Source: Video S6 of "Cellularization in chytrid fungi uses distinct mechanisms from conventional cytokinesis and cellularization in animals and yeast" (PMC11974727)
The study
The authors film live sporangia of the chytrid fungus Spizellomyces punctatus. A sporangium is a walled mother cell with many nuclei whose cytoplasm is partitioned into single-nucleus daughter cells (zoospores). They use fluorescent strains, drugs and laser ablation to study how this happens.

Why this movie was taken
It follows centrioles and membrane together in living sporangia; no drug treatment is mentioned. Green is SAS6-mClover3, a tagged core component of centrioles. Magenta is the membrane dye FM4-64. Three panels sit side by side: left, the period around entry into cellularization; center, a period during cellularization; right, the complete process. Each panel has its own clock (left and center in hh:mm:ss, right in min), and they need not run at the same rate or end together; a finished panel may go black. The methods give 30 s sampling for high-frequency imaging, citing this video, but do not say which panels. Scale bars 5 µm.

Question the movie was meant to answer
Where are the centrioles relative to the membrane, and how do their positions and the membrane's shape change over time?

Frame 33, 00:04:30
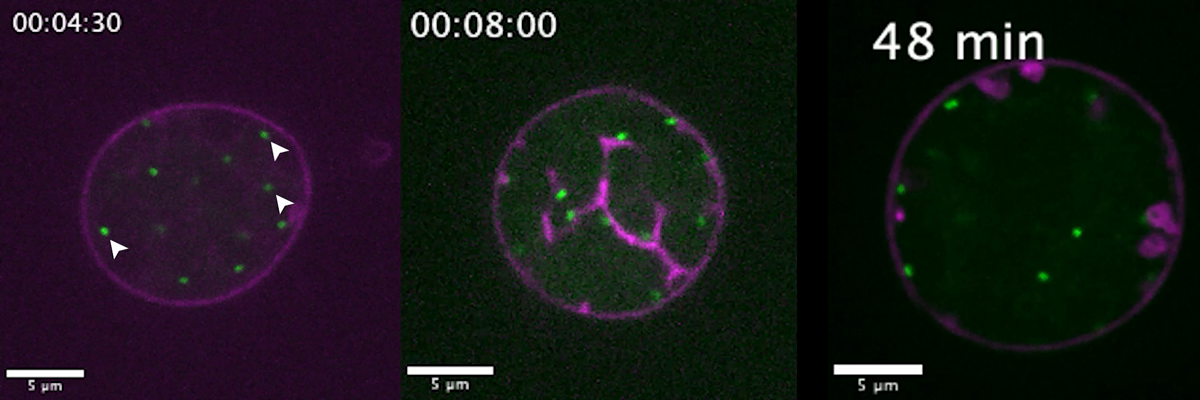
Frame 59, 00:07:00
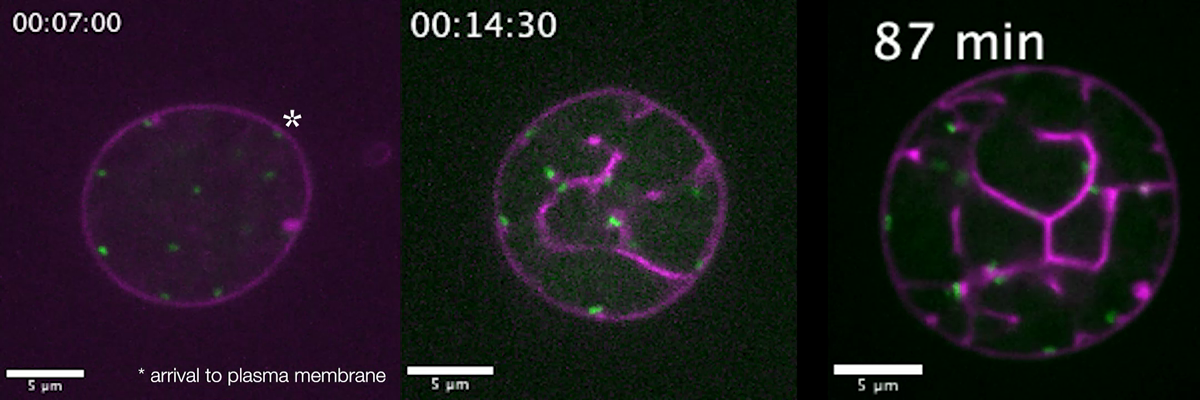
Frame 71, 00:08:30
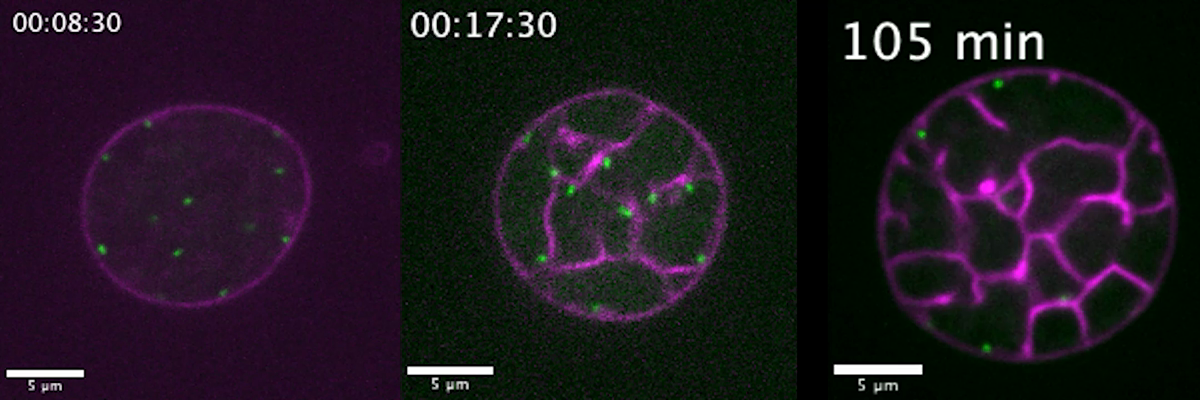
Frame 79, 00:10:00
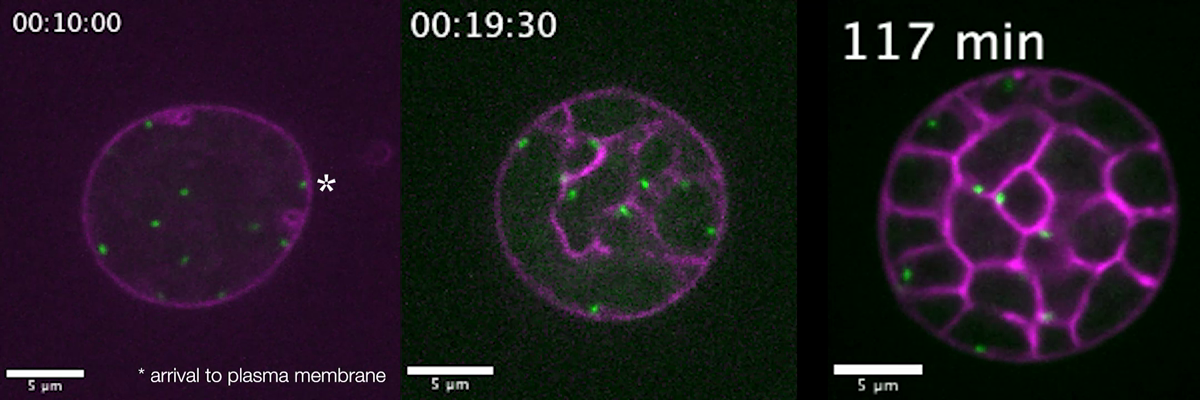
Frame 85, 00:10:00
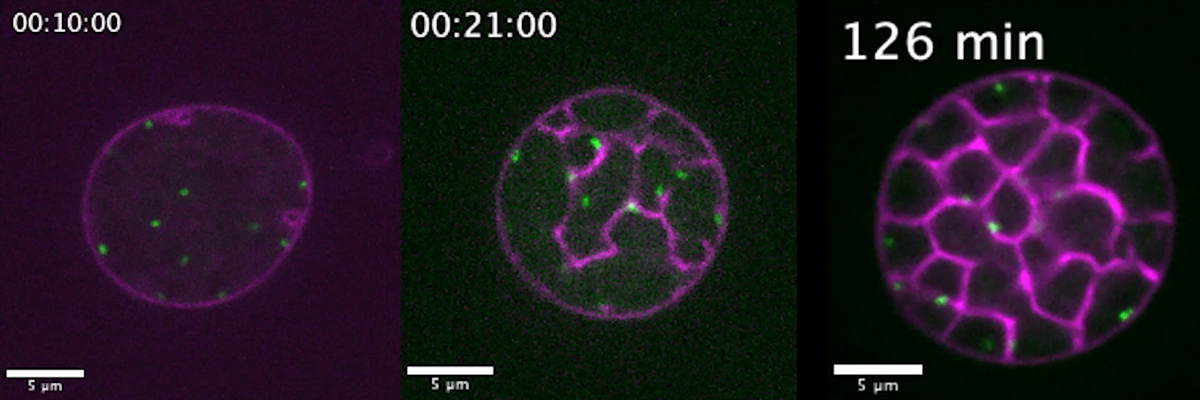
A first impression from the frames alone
Centrioles dock at the plasma membrane minutes before a vesicular furrow appears, with a variable delay. Seen: the marked centrioles arrive at 6:30, 7:00 and 10:00, and furrows are marked at the same sites at 14:30, 22:00 and 19:00, so docking leads by about 8, 15 and 9 min. Inference: docking may license a site, with a second, locally variable step such as membrane delivery or actin starting the furrow. Delays differ within one shared cytoplasm, which argues against a single global trigger acting at once on all docked centrioles. Nothing here tests causation.

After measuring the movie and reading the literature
Centrioles reach the membrane before furrows appear
In one optical plane of one stalled chytrid mother cell, centrioles sit under the surface membrane for several minutes before a small furrow shows beside them; the authors already report that order, and only one of the three hand-labelled delays stands up cleanly to measurement.

Three tests the claim needs cannot be run on this movie: 3D imaging of membrane around docked centrioles, ablation of a docked centriole, and a delay distribution from healthy cells. What follows is one optical plane of one entry-stage sporangium.

The printed times are read correctly: arrivals at 6:30, 7:00 and 10:00, furrows at 14:30, 22:00 and 19:00. One of the three delays is clean. The left centriole is at the membrane by 6.5 min, stays in view, and the membrane beside it is flat until 13 min, rising at 13.5-14.5: a wait of about 7-8 min. At the right site a membrane body visible from frame 1 touches the docked centriole at 11 min, so the wait is not membrane-free. The top-right centriole drifts out of focus and its membrane is sustained only from about 25 min.

As a group, docked centrioles show the same order, with a caveat. In the plain rotation test they had no excess membrane at 8-14 min, and none significant until 34 min, because large bodies dominate. Leaving out angles with large bodies, a choice made afterwards, there is no excess at 8-14 min and a clear one from 18 min, including for bright in-focus spots only; 14-18 min is significant only with dim spots included. Small late patches lie at centrioles in 5 of 5 cases at 36-39 min and 4 of 5 at 41-44 min, against about half expected for any angle. But 0 of 3 large bodies at 10-13 min lie on an in-plane centriole, and one docked centriole leaves with no furrow seen.

In the right panel, two hand-picked sites show lags of at most 3 and about 12-15 min, by eye. The two other movies opened cannot test it.

The mechanism is untested. The plane shifts and a frame is missing just before the left furrow mark. No furrow elongates by 44:30, whereas Stage 1 to 2 usually takes roughly 8-20 min, and the authors blame likely phototoxicity for such failures. Unequal delays do not exclude a global trigger: growth, depth or dye visibility could differ.

The source paper already states the order in this video's legend, calls it suggested and unconfirmed in the text, and draws both steps. Figures 2, 3, 7, S1, S2 and S3 were viewed. Only the per-site timing is additional. I commit to an already reported sequence, with variability unproven.

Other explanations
1. Focal-plane sampling makes much of the spread. For: spots at fixed angles fade and return (top right 0-90 levels, upper left 10-83); the missing 14:00 frame and the brightening of several spots across 13.5-14.5 coincide with the left 'V' (its centriole goes 54 to 105). Against: the left site is empty of membrane for 7 min while its spot is bright; the group result holds for bright spots from 18 min, though not at 14-18. About 50% as main source of the spread.
2. Phototoxic stalling stretches delays. For: no elongation by 44:30 against roughly 8-20 min Stage 1-2 in Fig. S1B; paper says such imaging typically kills cells. Against: a second sporangium that completes has one lag of about 12-15 min by eye. About 60% as contributor.
3. Membrane first, centriole joins. For: body from frame 1, contact at 11 min at the right site; first vesicles about 10 min before peak nuclear enrichment in Figs 2B, S1. Against: left site and group test. About 30% for some sites.
4. Global trigger with unequal growth, depth or dye visibility. Unequal delays do not exclude it; most group excess does begin within 14-22 min, which fits a shared onset. Not tested; about 35%.

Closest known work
PMC11974727 (opened; the source, nearest): same movie, order and two-step model. Left as new: only the measured per-site timing and the rotation test, in one plane of one cell. PMC13710129 (opened, passages): Sphaeroforma furrows guided by nucleus-MTOC position and lying between nuclei; cites the chytrid result; no dock-to-furrow delay seen. PMC12659703 (opened, passages): Rhizoclosmatium centriole remodelling and distal-appendage genes; no live timing seen. PMC7213984 (opened, passages): Spizellomyces cellularization and actin; no centriole timing seen. PMC13408954 (not opened, abstract only): enlargement of vesicles docked to the mother centriole as a trigger of ciliogenesis; different system.

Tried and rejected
First polar map had a wrong centre, replaced in a check. Outline radius is stable (s.d. about 2 px), so drift does not create arrivals. Bleed-through is unlikely: bright docked spots at 8-13 min show no magenta rise. Automatic onsets at 12 and 77 deg (24 min, none) are unreliable because baselines contain neighbouring bodies or a moving spot; the 29 min crossing at 248 deg followed that centriole's departure. The unfiltered rotation test did not support membrane gain at 14-34 min; only the post hoc exclusion of large bodies did. The 310 deg and about 240 deg patches and the large bodies have no in-plane centriole on most frames. Right-panel kymograph is spoilt by the text overlay and imperfect outlining, so images were read by eye.

